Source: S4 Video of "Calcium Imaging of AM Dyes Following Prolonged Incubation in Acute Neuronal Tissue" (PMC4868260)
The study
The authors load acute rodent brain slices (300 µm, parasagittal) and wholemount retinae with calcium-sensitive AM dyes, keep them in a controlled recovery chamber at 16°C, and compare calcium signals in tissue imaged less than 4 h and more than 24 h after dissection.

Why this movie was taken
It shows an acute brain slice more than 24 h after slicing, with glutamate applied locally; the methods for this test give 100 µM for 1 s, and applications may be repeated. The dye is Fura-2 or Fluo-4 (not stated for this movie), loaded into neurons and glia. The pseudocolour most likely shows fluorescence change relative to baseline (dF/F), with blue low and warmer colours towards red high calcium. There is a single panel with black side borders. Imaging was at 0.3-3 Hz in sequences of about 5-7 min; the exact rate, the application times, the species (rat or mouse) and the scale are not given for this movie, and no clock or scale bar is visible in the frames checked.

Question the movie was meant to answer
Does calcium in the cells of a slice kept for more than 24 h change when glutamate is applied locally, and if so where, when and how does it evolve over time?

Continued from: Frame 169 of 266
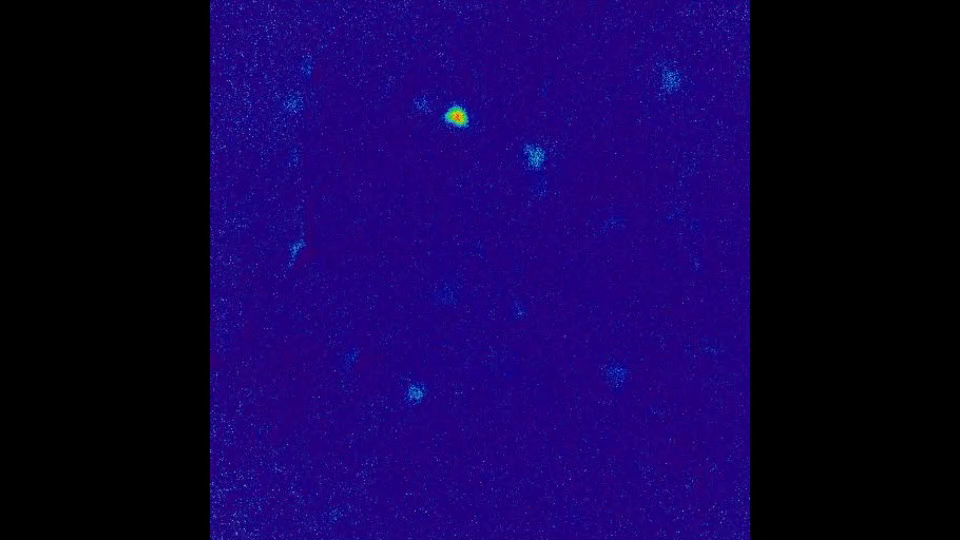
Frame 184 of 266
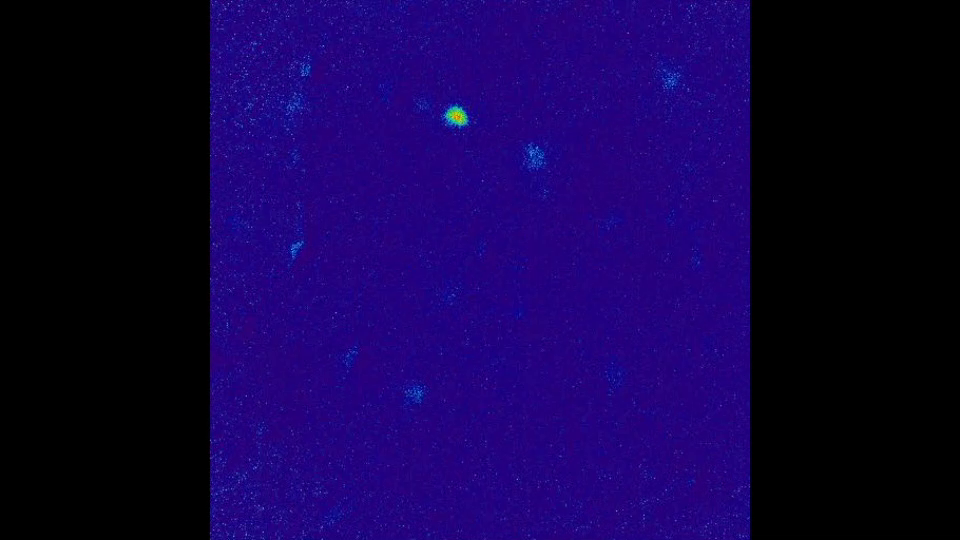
The slice is almost quiet again, except for the one upper cell that still holds most of its second calcium load. Its centre dims slightly by frame 184, 62 frames after onset (about 70-100 s if the recording lasts 5-7 min), so extrusion is probably just outpacing entry and release, although bleaching could contribute. At this pace, sustained entry nearly balanced by pumps, or mitochondria returning stored calcium to the cytosol, would both fit.

The remaining responders follow a shallow tail: the lower-right cell fades towards baseline and the round lower-left cell weakens, while the upper cell of the central stacked pair stays modestly raised. The weak neighbour beside the exceptional cell does not rise with it, so the prolonged load still looks cell-specific. No new cells join, and faint signals near the slice's left part only flicker within the noise.

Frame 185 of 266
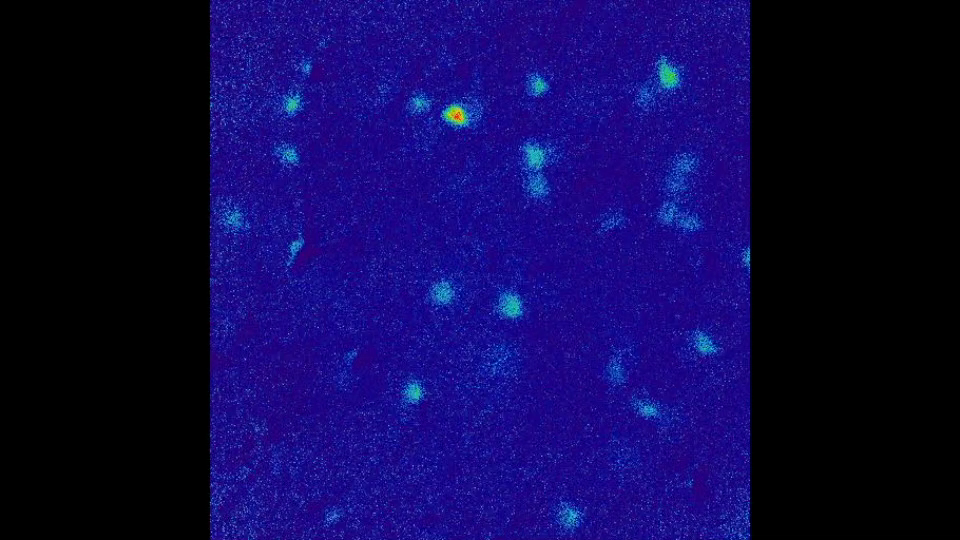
About twenty scattered cells raise their calcium together for a third time, within one frame, so glutamate has very probably been applied again, 63 frames after the second onset (about 70-100 s if the recording lasts 5-7 min). The stacked pair, the central round cells, the right-hand cluster and the two strongest upper cells all respond again, so repeated loading has not silenced their receptors or calcium entry. Fast AMPA/NMDA-driven depolarisation remains the best fit.

The upper cell that kept its second load gains more calcium on top of it. It therefore still responds, which argues against complete receptor desensitisation or a dead, leaking cell, and its dye was not fully saturated at frame 184. Its weak neighbour rises too, as a separate cell would.

That carried-over cell, visible just before and after onset, also appears to shift by less than a tenth of its width in this frame, so the puff probably nudges the tissue. A nudge timed to the rise favours an applied stimulus over a spontaneous network burst, but it means mechanical stimulation could contribute. The oblique patch brightens once more without its dark flank deepening. Peak sizes cannot be compared yet.

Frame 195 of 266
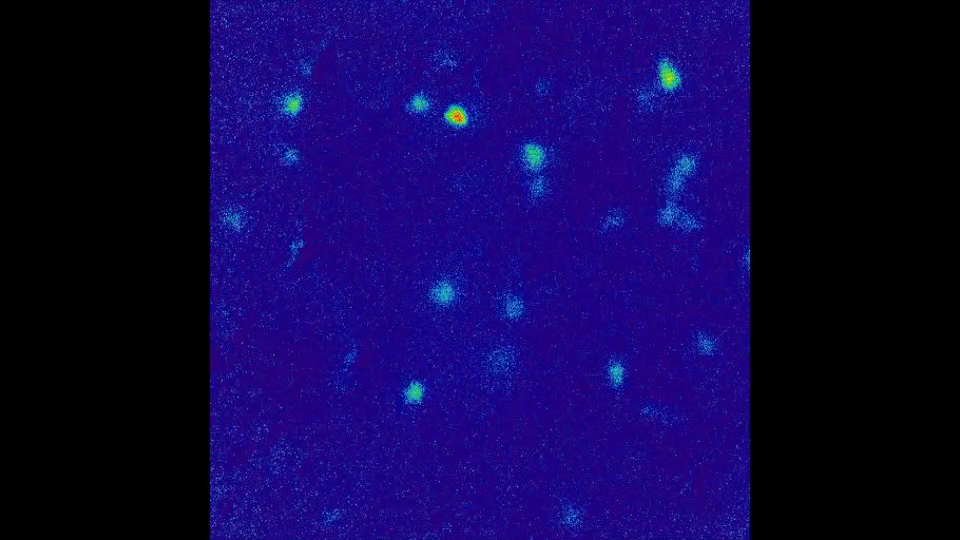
The responding cells complete a third calcium load and begin clearing it, repeating several of their earlier recovery patterns. Calcium climbs until about frames 188-190, 3-5 frames after onset (roughly 3-8 s if the recording lasts 5-7 min), much as before. The small upper cell then drops sharply by frame 192 and is close to baseline by frame 195, as late as after the second application and later than after the first. The right-hand of the two central round cells and the elongated lower-right cell also fall steeply, and the neuropil-like haze fades with them. This shared timing suggests that the depolarising drive ends, letting extrusion dominate in cells that clear quickly.

The two strongest upper cells stay high, as does the upper member of the stacked pair while its partner recovers. Two cells now join the slow group: the weak neighbour of the exceptional cell and a cell near the upper left stay near their peaks, although at this stage of the second response the neighbour had lost most of its load. A small cell beside the fading lower-right one also holds its calcium, so such close neighbours probably differ in firing, buffering or extrusion rather than glutamate dose. No wave or delayed recruitment appears.

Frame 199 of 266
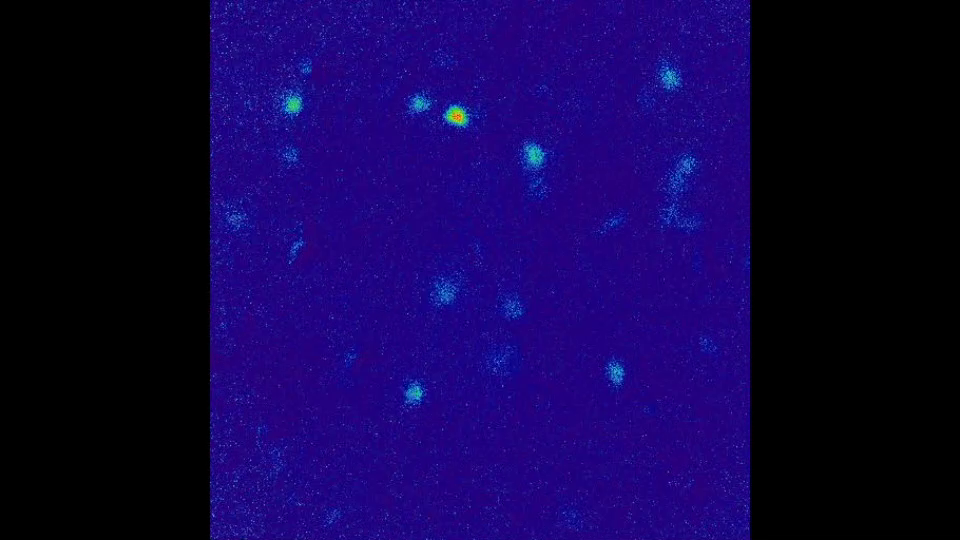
The responding cells are now mostly in net calcium extrusion, and the upper cell near the edge leaves its plateau. Its calcium falls steadily through frame 199, losing over half its signal in about 5-6 s if the recording lasts 5-7 min. It passes half of its peak about 13 frames after onset, compared with about 9 and 12 after the first two applications, so the same steep fall comes later each time. A neuron whose firing or NMDA-driven entry lasts longer with each load would fit, as would a larger puff or slower Na⁺/Ca²⁺ exchange; in suprachiasmatic neurons, longer glutamate exposure loads sodium and slows calcium clearance (PMC10095050).

The other strongest upper cell barely dims under the same conditions, as after its second load, so its slow clearance recurs. Part of its height is load carried over from before, and dye saturation may still mask some decline. Its weak neighbour and the upper-left cell also keep most of their load.

The stacked pair's upper cell, the round lower-left cell and the right-hand cluster decline more gently. The site that was raised before any application thins to an oblique streak in the mid-right, perhaps a process clearing later than its soma, or slight movement.

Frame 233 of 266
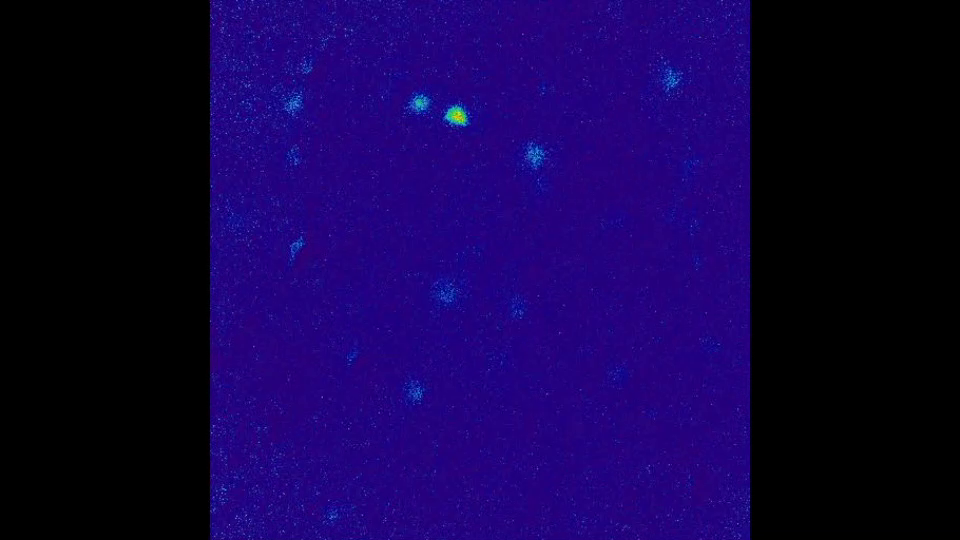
The responding cells complete most of their third recovery, and no fourth synchronous rise interrupts it, so extrusion still works after three loads. The elongated lower-right cell was already clear by about frame 199, and the right-hand cluster loses most of its remaining signal by about frames 210-216. The upper cell near the edge follows its steep fall with a long, nearly level tail above its earlier baseline. The stacked pair's upper cell clears gradually throughout. A fast fall followed by a slow tail would suit pumps and Na⁺/Ca²⁺ exchange outrunning entry, then being slowed by calcium leaving buffers or mitochondria.

The exceptional upper cell dims gradually and is still strongly raised 48 frames after onset (about 55-75 s if the recording lasts 5-7 min), again favouring slow clearance over permanent failure, though bleaching could contribute. Its weaker neighbour holds a plateau, perhaps creeping up slightly, until about frame 222 and then starts to fall. The upper-left cell also stays high until about frame 213 and then drops within roughly ten frames. Both had cleared their first two loads sooner, so prolonged loading is not confined to one cell; residual entry, store release or longer firing could sustain it, without spreading further.

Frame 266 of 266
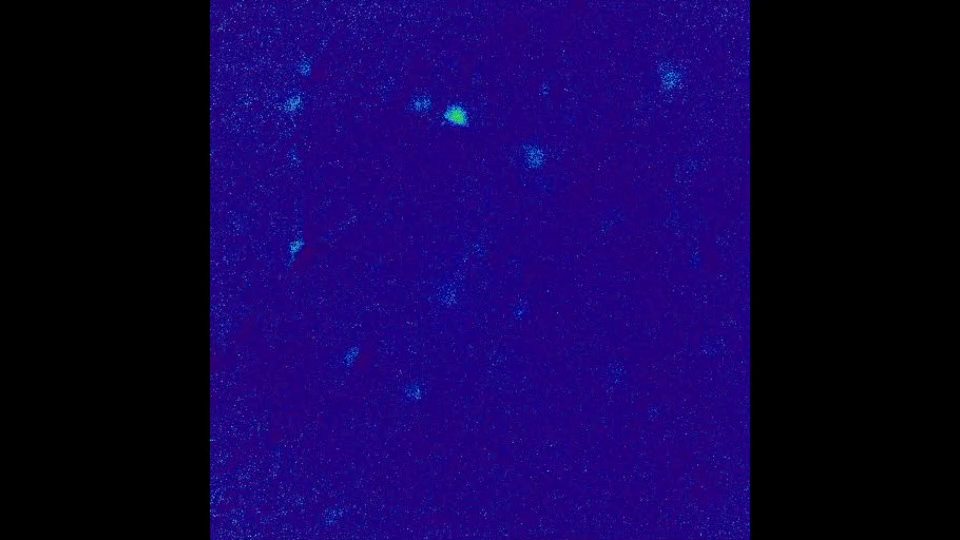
The slowest responders are now clearing their calcium, so extrusion still outpaces entry even there. The weaker neighbour falls gradually from its plateau to a faint residue. The exceptional upper cell also dims steadily but remains the most raised, 81 frames after the third onset (about 90-130 s if the recording lasts 5-7 min). Slow mitochondrial return or weak residual entry would fit; bleaching could exaggerate the decline, and full recovery is not seen.

The upper cell near the edge, the upper-left cell and the stacked pair's upper cell hold a modest, almost level elevation, above where they started the recording, so their resting calcium may have shifted, although baseline drift could look similar. Most other responders are near baseline, with no fourth synchronous rise. By contrast, the oblique patch, one below it and one near the upper edge sharpen alongside reduced flanks, so slow tissue drift or swelling is likelier there than calcium entry.

Three probable glutamate applications therefore evoked rapid, repeatable rises, with recovery that differs between cells and becomes slower in most of them, without spreading overload, in tissue kept over a day.

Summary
Neurons and glia keep cytosolic calcium low with pumps, exchangers and stores. Glutamate overrides this through AMPA/NMDA receptors, voltage-gated calcium channels and metabotropic store release; transporters then clear it and extrusion restores baseline. The dye reports only the calcium, so the routes are inferred.

If 266 frames span 5-7 min, one frame is about 1.1-1.6 s. The slice was almost silent until frame 53 (about 60-85 s), apart from one site that rose by itself from about frame 23. Then about twenty scattered, mostly soma-like cells raised calcium within one frame, and that early site stepped up with them. Largely the same cells responded again at frame 122 (about 2.3-3.2 min) and frame 185 (about 3.5-4.9 min). Each load grew for about 3-5 frames, then cells recovered at different rates, some within ten frames and others over fifty or more. Recovery began later after the second and third applications in most cells. One upper cell recovered well after the first load but held much of its second and third; it was still raised, though declining, at frame 266. No wave or spreading overload appeared.

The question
Yes: calcium rises when glutamate is very probably applied, but the movie answers only partly, because no marker confirms the application times. Synchronous onsets at frames 53, 122 and 185, against nearly quiet tissue at frames 52, 121 and 184, show repeatable responses in distributed cells, led by two upper cells. Frames 55-58, 125-127 and 188-190 show the peaks; 60-121, 129-184 and 195-266 show recovery. The movie cannot establish receptor type, cell identity, absolute calcium, or the fraction of cells alive, because silent cells are invisible. Without fresh tissue or a vehicle puff, it cannot show that responses are normal, or exclude mechanical stimulation; a slight tissue shift at the third onset makes that control important.

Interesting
First, cells largely kept their rank in recovery: the small upper cell was always among the first, close to baseline about seven frames after the first onset and ten after the others. This could reflect stable differences in firing duration, buffering or extrusion. I am fairly confident of the pattern, not the cause. Patch recording during imaging, with and without TTX or Na⁺/Ca²⁺-exchange block, would separate these.

Second, recovery slowed with repetition. The typical responder lost half its peak signal about 9 frames after the first onset and 12 after the later two, although peaks were similar in most cells; a few cells, such as the small lower-right one, sped up by the third. The strongest upper cell and, after the third load, its neighbour and an upper-left cell were delayed far more. A larger puff would explain a shared delay. So would sodium loading: in suprachiasmatic neurons, longer glutamate exposure slowed calcium clearance (PMC10095050). Impaired mitochondria or prolonged NMDA-receptor entry may add to it in the slowest cells. I am confident of the slowing; dye saturation could distort the strongest cell. A measured puff volume, sodium imaging, a low-affinity dye and delayed AP5 would test this.

Third, single cells raised calcium alone: the first site from about frame 23, one stacked-pair cell near frame 89, and a lower-half cell over frames 108-121. The first and last still responded to glutamate, so these rises did not exhaust their entry routes. Store release or firing is possible; in striatal slices both neurons and astrocytes show slow spontaneous transients that persist without action potentials (PMC3893197). Confidence in the cause is low. TTX, store depletion and SR101 labelling of astrocytes could distinguish these.

